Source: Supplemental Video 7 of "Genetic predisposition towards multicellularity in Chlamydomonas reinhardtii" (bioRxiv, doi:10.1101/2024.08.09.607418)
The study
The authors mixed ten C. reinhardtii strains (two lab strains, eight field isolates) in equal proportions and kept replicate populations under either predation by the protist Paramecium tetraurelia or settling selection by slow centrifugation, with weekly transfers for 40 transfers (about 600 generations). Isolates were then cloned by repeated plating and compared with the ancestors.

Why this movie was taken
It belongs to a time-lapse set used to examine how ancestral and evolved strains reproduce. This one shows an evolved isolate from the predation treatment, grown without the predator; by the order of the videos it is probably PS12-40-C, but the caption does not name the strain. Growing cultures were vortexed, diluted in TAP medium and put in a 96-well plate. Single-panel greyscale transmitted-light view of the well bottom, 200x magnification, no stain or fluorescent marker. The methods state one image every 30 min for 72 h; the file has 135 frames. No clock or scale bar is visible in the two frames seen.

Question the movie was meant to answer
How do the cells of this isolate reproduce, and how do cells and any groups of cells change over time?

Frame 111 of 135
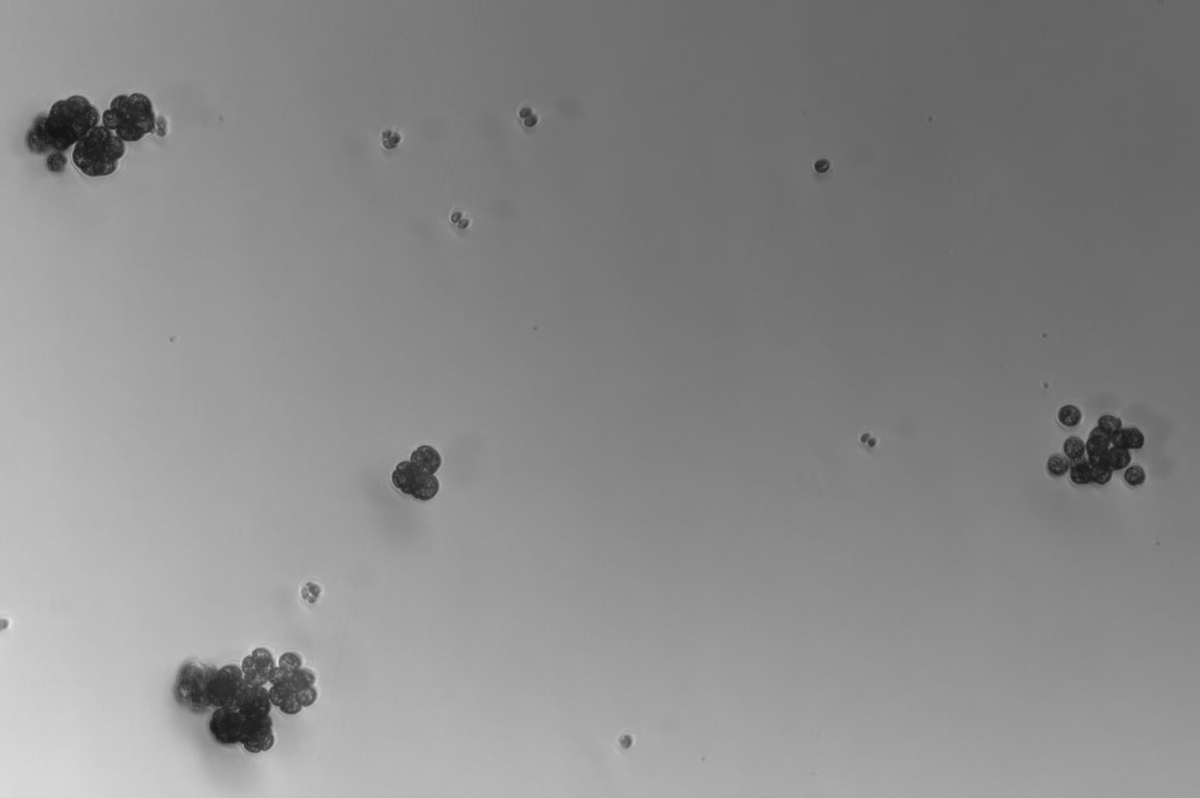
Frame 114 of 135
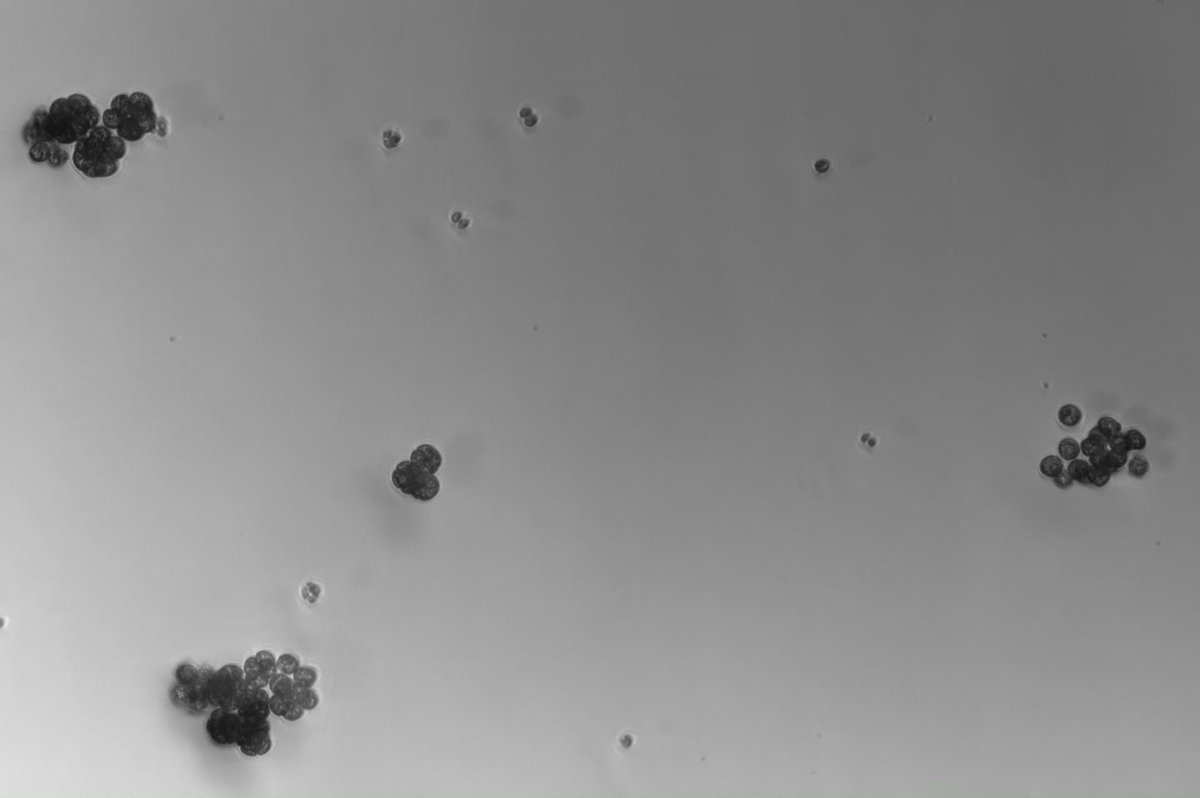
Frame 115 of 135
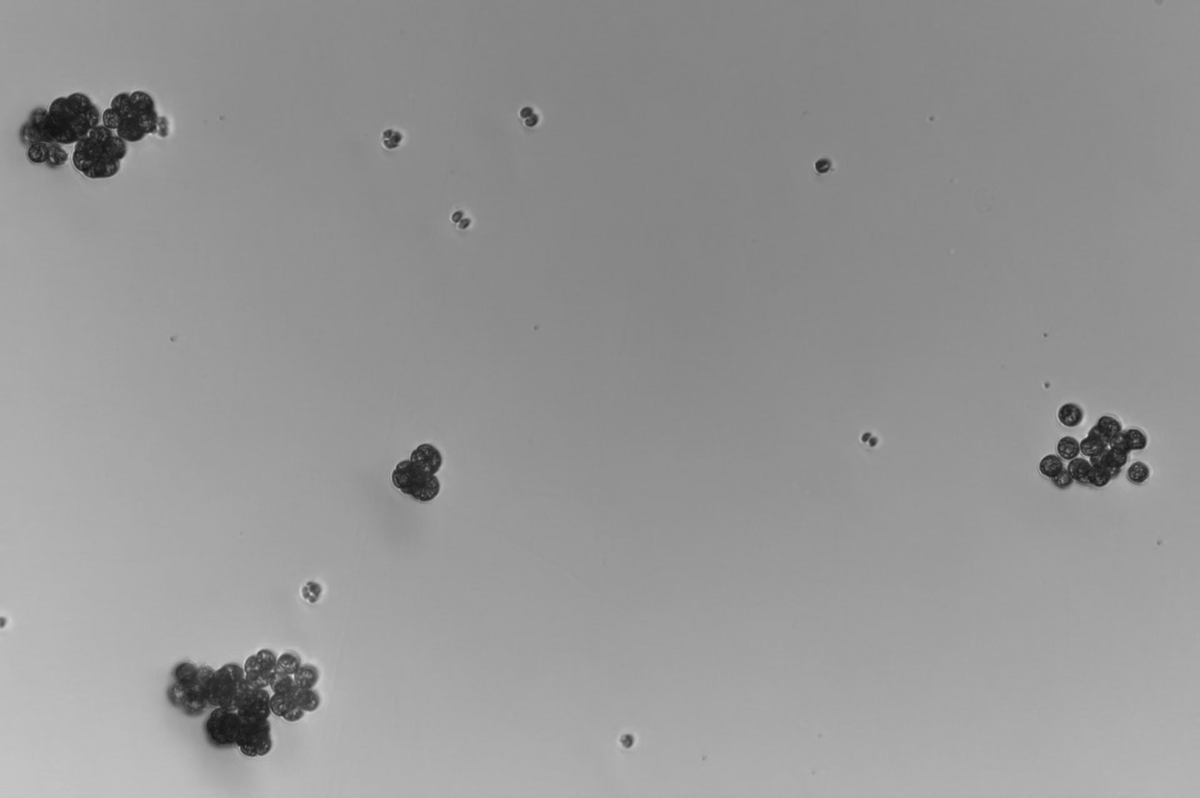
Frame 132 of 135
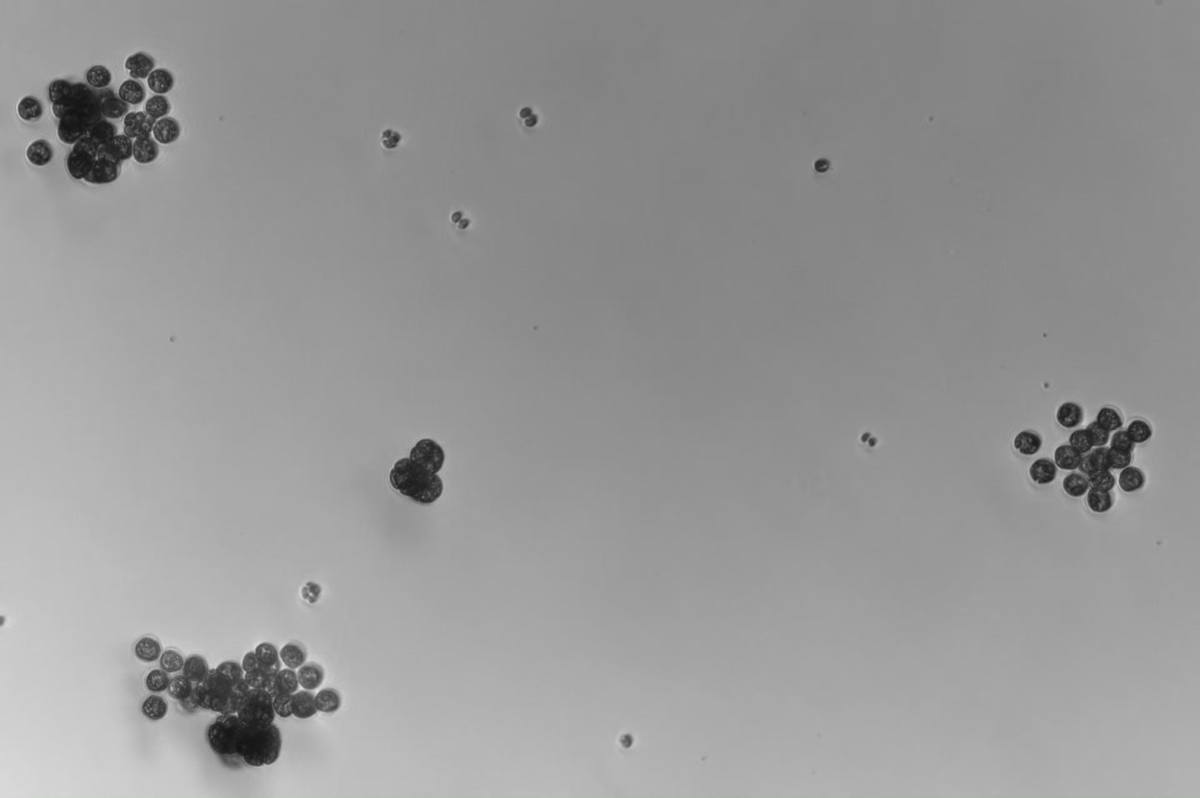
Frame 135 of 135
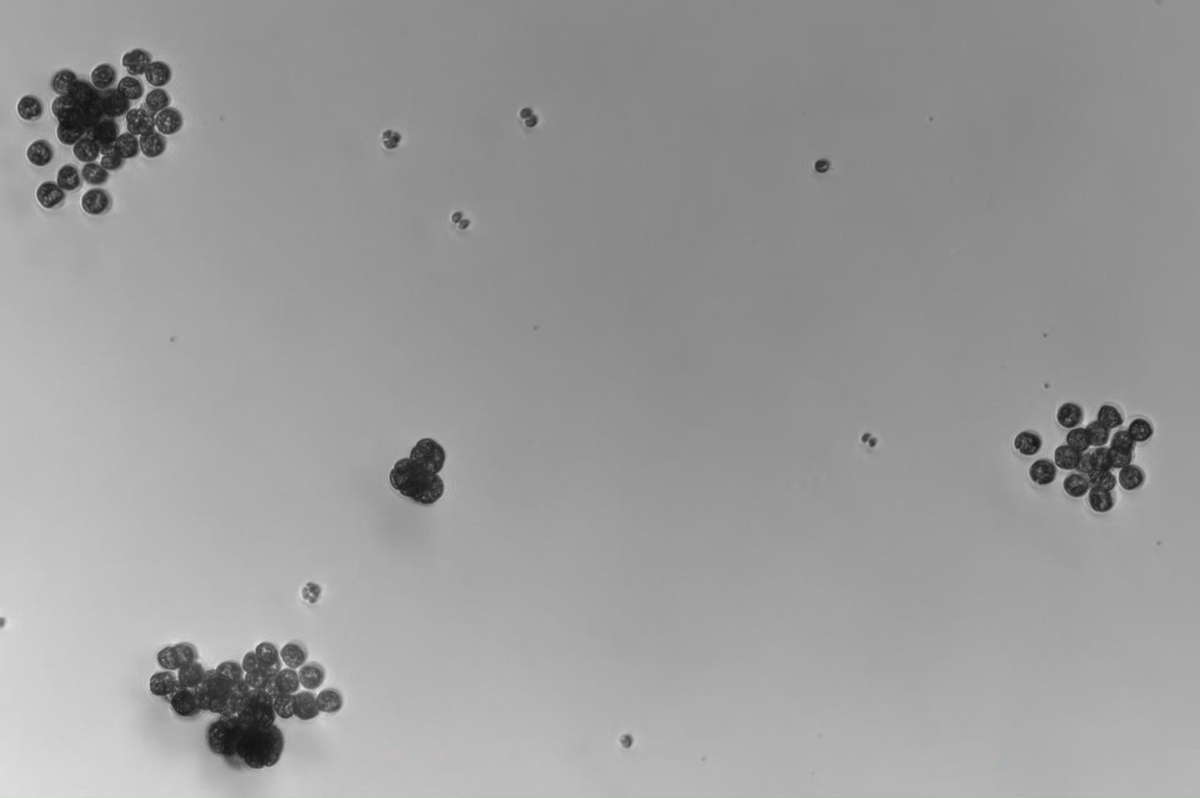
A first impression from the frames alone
Families open abruptly, then stop as a loose patch with cells only a few diameters apart. Seen: after about 40 h of tight packing, families spread within single nominal half-hour steps (lone-ball bunch near frame 127, upper-cluster lobes by frames 131, 132 and 135). The bunch then keeps nearly the same arrangement and gaps to the end. Cells that regained swimming would leave the field. Inference: a binding layer fails, and the cells either settle from a pile into a monolayer or are held by a transparent swollen matrix. The matrix option would make this a second, looser stage of group life rather than true dispersal, which would matter against a gape-limited predator.

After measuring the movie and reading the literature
Algal clusters loosen but their cells stay put
Late in the film, two tightly packed clusters of an evolved green alga loosen in sudden steps into patches whose free cells mostly stay within about half a cell width of their neighbours, much as already described for a related evolved strain.

What holds the cells together could not be tested here: this movie has no stain, ink, flow or fast imaging. What follows separates what was seen from what is inferred.

Seen: late in the movie, compact clusters come apart, but freed cells mostly do not leave. The lone cluster grows by about 1.9% in outline per frame, then jumps by about a third at frames 110 and 127; the upper cluster jumps by a fifth at 128 and 135. Field shift is under a pixel and other objects are continuous at 127, so this is not a splice. A detected free cell's place was empty in the next frame in 1 of 48 intervals here, 0 of 42 in Video 6, 0 of 1 in Video 5, and 29 of 520 in the ancestor. These intervals repeat the same cells, so the contrast is only suggestive.

The first account needs three corrections. Opening is staged from about frame 103 (51 h at the stated interval). Gaps around free cells are at most about 0.4 of a cell width. The patch is not wholly fixed: one free cell moves back at 122, and at least 2 of 6 outer positions in the lower cluster shift at 133 as its outline shrinks 13%.

Loosening repeats in 3 of 5 other movies opened (4, 6 and the start in 5), and is absent in Video 2 and the ancestor. Large sudden steps repeat less well, and smaller steps also occur without opening.

Inferred: incomplete hatching, with leftover wall or matrix holding part of the patch, about 55%. Support comes mainly from outside the movie: Figure 2F shows spaced cells in a bounded patch after spinning and pipetting. The close rival is a pile of inert cells slumping into a monolayer, about 40%. It fits overlapping blurred cells coming into focus, and ancestor cells also become still late. A uniformly swelling gel is disfavoured, since the cell freed at 110 stayed put at 127. No matrix edge was seen, but that test lacked a valid positive control.

The paper gives the end state and the matrix claim, not the process. Herron et al. 2019 had already seen white spaces open between cells that then stayed equidistant, in strain B2-01. What remains new is small: other isolates, step sizes, gaps and two reversals.

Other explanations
1. Wall failure, then passive slumping of a pile of non-motile cells into a monolayer, no functional matrix (about 40%). For: overlapping, blurred cells come into focus; at 127 hull rises 32% but area 12%; late ancestor cells are also still. Against: the return at 122 and the shrinkage at 133, though local jostling could cause both; Fig. 2F spacing after spinning. It can act together with the best explanation.
2. Cells swim and return between frames (about 3%). Against: matches of 0.99 at one place over many frames and 1 of 91 intervals emptied. The one mover could be local motility; flagella cannot be resolved.
3. Stage jump, focus change, missing or spliced frames (about 2%). Against: sub-pixel field shift, other objects continuous at 127, repeats elsewhere.

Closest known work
PMC6382799 (Herron et al. 2019, relevant passages opened) is nearest. Same: same predator, same 72 h, 30 min, 200x assay; in predation-evolved strain B2-01 dividing cells separate while held by maternal ECM or wall, 'seen as white spaces appearing between cells, which then remained equidistant in a rigid structure'. Left as new: other isolates, measured step sizes and gaps, and two small reversals.
PMC5790280 (passages opened): evolved colonies are largely immobile in a shared transparent matrix but release motile single-celled propagules at a 16-cell burst size; here free cells mostly stay.
PMC11638089 (opened): commentary on dyrkp1 and MMP mutants, where slow mother-wall breakdown gives palmelloids; a candidate mechanism, untested here.
PMC6124120: listed in checks, not opened.

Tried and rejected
Matrix halo by contrast stretching: only diffraction rings and shading in the main movie; Video 2 gave ambiguous veils, so no valid positive control. A first free-cell fate script returned no output and was replaced by a check. Isolated-cell detection misses touching cells. Middle-cluster hull unusable (steps from -52% to +120%). Video 5 frame 100 drops of 12-14% occur in three clusters at once and are treated as an imaging artefact. Debris tracking was poor (0.61-0.82), so the field shift of a check was used. Video 4 has many near-identical frames and was used only by eye. An earlier reading that five cells retracted as a group was narrowed to at least 2 of 6 positions.

